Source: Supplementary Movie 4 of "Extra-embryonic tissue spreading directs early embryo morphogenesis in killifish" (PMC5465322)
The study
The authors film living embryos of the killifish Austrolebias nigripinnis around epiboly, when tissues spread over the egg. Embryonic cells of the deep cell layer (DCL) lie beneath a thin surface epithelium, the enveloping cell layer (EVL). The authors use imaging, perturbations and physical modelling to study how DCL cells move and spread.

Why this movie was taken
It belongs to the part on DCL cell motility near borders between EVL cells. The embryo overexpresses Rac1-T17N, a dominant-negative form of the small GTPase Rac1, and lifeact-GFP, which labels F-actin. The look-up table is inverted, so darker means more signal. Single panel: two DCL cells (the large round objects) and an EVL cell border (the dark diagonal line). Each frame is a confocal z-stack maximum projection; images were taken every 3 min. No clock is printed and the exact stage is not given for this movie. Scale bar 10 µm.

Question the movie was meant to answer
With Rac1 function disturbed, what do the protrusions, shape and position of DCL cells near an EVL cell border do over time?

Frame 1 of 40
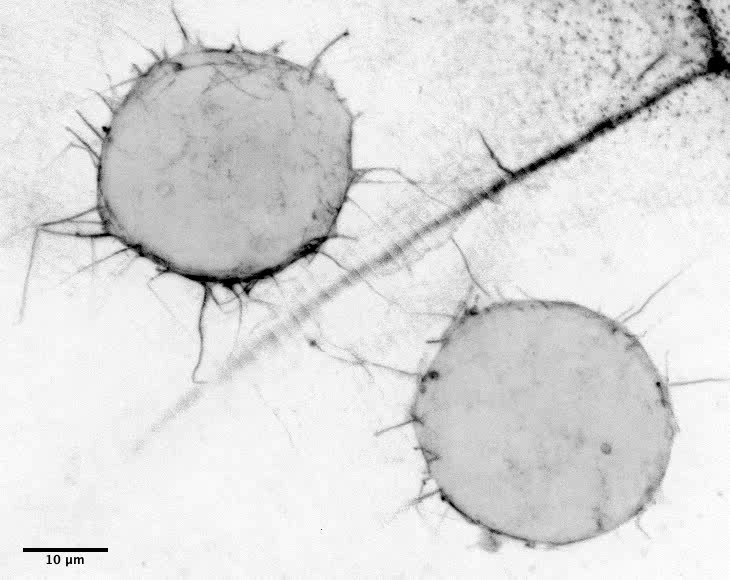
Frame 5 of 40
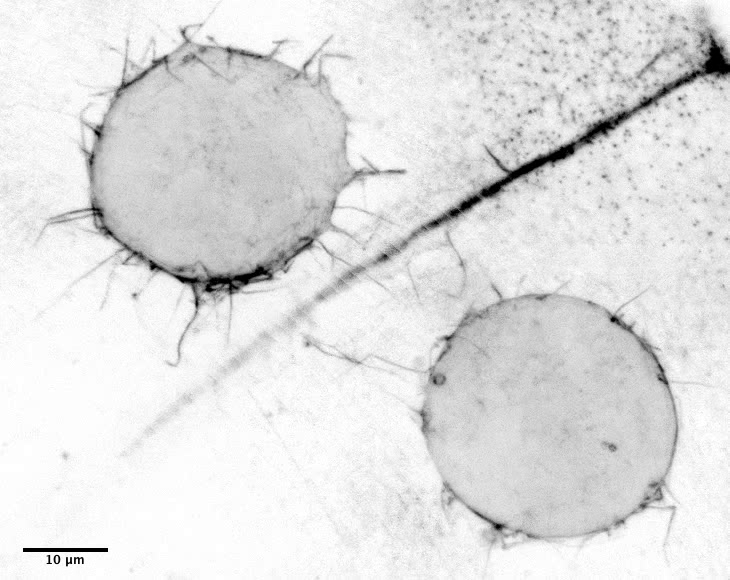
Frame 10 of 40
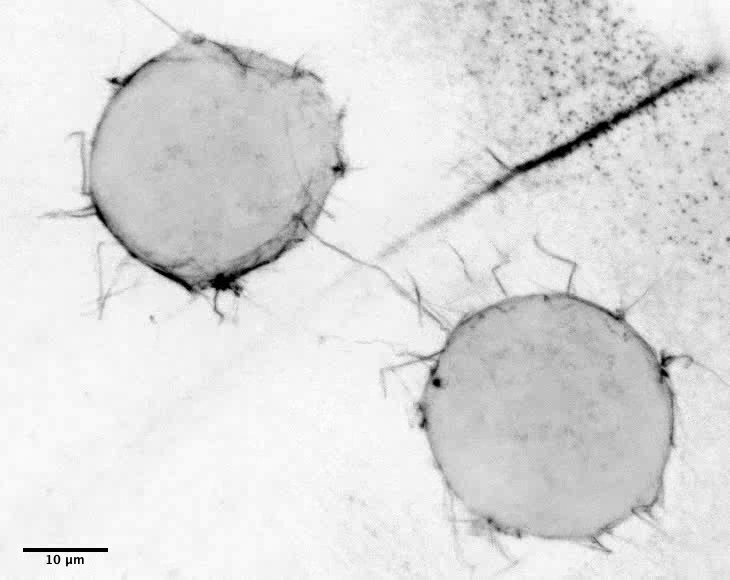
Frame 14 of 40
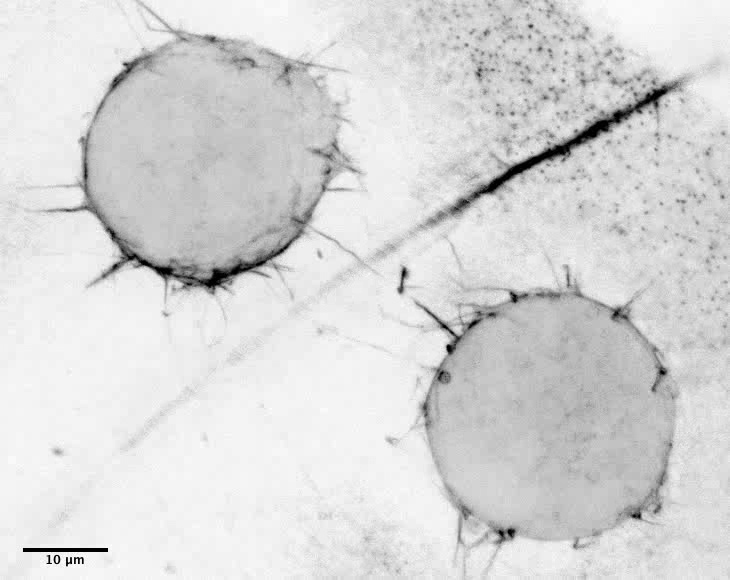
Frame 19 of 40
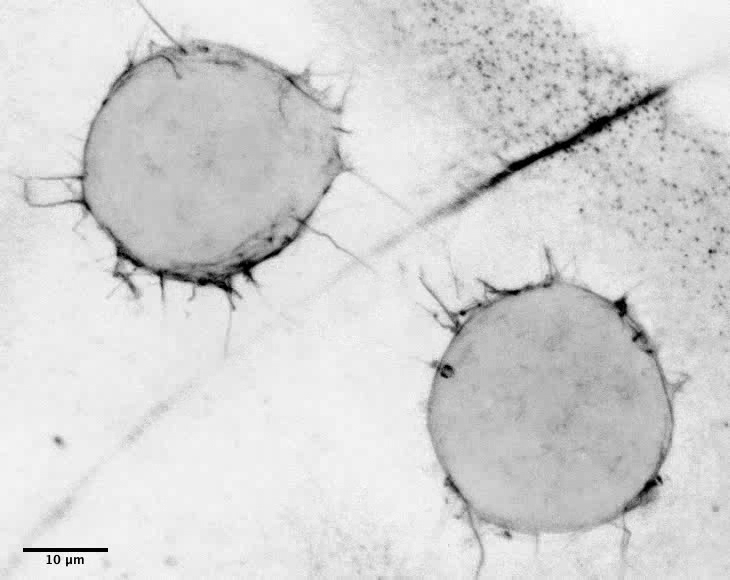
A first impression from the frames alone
The EVL border itself bears F-actin spurs that shorten or come and go. Seen: a dark, F-actin-rich spur leaves the border at an angle. It is roughly 6 µm long by eye at the start, about 4 µm by frame 10 and a faint stub by about frame 19, while its base stays put. A second thin spur, about 5 µm long, appears on the opposite side around frames 13-18 and then fades. Neither is connected to a visible DCL cell, and the notes treat the border as passive. Inference: these could be basal protrusions or actin cables of EVL cells anchored at the junction, remnants of a shrinking junction, or filopodia of an unseen DCL cell. If EVL cells extend basal processes, the substrate may signal to or mechanically engage DCL cells. Focal drift could contribute to the fading, but the first spur shortens while the adjacent border stays sharp.

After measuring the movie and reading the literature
Actin spikes on surface-cell borders
In one living killifish embryo, one border between surface-layer cells carries two thin actin spikes, one of which appears to shorten over half an hour, and they look like the surface-layer protrusions the same paper already shows in fixed embryos.

The tests that would settle this finding cannot be run: there are no z-slices, no EVL-only label and no matched control at this magnification. What follows rests on 2 spurs on 1 border in 1 embryo.

The border between surface-layer (EVL) cells is not bare. A thin actin-rich spike leaves mid-border on the upper cell's side. Its traced length is 6.5 µm at frame 1, 3.9 µm at frame 9 and about 3 µm at frame 13, where it can no longer be told from chains of puncta. Its base stays on the same kink. A fainter spike appears on the other side, traced at 4.5-6.0 µm in frames 12-19 and longer than all five comparison windows in 7 of 8 frames. The first reader missed a third filament opposite it, and the two may be one strand passing under the border.

Whether the first spike really retracts is less clear than its look suggests. Its contrast falls as it shortens in two of three measurements, it widens, and its length tracks the growing contrast of nearby puncta (rho about -0.7), as a focus shift would produce. In the other direction, frame-to-frame changes are uncorrelated, its length at half of its own brightness falls from 5.4 to 3.6 µm over frames 1-11, shortening continues after puncta contrast has levelled off, and it does not recover when another focus index reverses. I favour partial retraction only slightly. The later fade, and the loss of the second spike as its stretch of border leaves the stack, should not be read as dynamics.

The best reading of identity is a basal protrusion of an EVL cell. This is inferred from likeness. Fig. 5d,e marks E-cad-rich filopodial and lamellipodial-like protrusions of the EVL basal surface at EVL borders, and 1 of 5 other movies, Movie 5, shows border fans and a branched spike without a visible deep cell beneath. A filopodium of an unseen deep cell remains possible, more so for the second spike.

The published Fig. 6h appears to show this field rotated, with the first spike visible and unlabelled. Fig. 10j,m, the other Rac1-T17N data, concerns deep-cell positions only. In zebrafish, EVL basal protrusions at cell contacts are known from phalloidin and electron microscopy and are compromised without EpCAM (PMC2700972). What is left as new is a live glimpse of such spikes in one Rac1-T17N embryo. Dependence on Rac1, and any effect on deep cells, is untested.

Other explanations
(1) For the shortening: progressive defocus or clipping of a tilted, static spike, about 40%. For: length tracks puncta contrast, rho about -0.7; contrast falls and width rises. Against: step changes uncorrelated, shortening continues after puncta contrast levels off, no recovery when the left-border index reverses. (2) For identity: filopodium or retraction fibre of an unseen or departed DCL cell, about 20% for spur 1, about 35% for spur 2. For: DCL filopodia here are similar, and spur 2 plus the third filament may cross the border. Against: no such cell in view. (3) Apical microridge or cortical cable, about 12% for spur 1, higher for spur 2, which lies among puncta. Against for spur 1: it is sharp before the puncta, read here as apical, come into view around it. (4) Remnant of a shrinking junction, about 3%: no third cell or vertex at the base.

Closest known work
NEAREST: PMC5465322 (source, opened), EVL basal protrusions at EVL borders in the same species, E-cad labelled, fixed. Left as new: a live lifeact view of 2 such spurs in 1 Rac1-T17N embryo, with apparent shortening. PMC2700972 (opened by passages): zebrafish EVL cells form basal protrusions at EVL-EVL contacts, seen by phalloidin and TEM, longer during gastrulation and compromised in MZepcam mutants; differs in species, fixed tissue, no Rac1 block. PMC3008747 (opened by passages): cites EVL filopodial activity toward the yolk layer; different place. PMC6119192 and PMC10173786 (not opened, abstracts): junction-based lamellipodia in endothelium and MDCK cells, an analogy only.

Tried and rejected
My first claim that spur 1 shortened at constant contrast and width was withdrawn: it held for one tracer only and failed on two others. The 80-20% tip taper was too noisy to separate clipping from retraction: long in frames 1-3 in a check (4.0-4.5 µm), mostly 0.4-1.8 µm in a check. Null tracing on puncta chains gives false spurs mostly up to 3-4 µm and occasionally to 6.9 µm, so late lengths are not claimed. A contrast of thin spurs under Rac1-T17N with broad fans in Movie 5 was dropped: faint fans also occur in the main movie and resolution differs. Movie 5 fan height (20-49 px, 188 px = 30 µm, about 3-8 µm) is comparable with its bare stretch (9-15 px) only in frames 1-12, before a DCL cell enters that stretch.

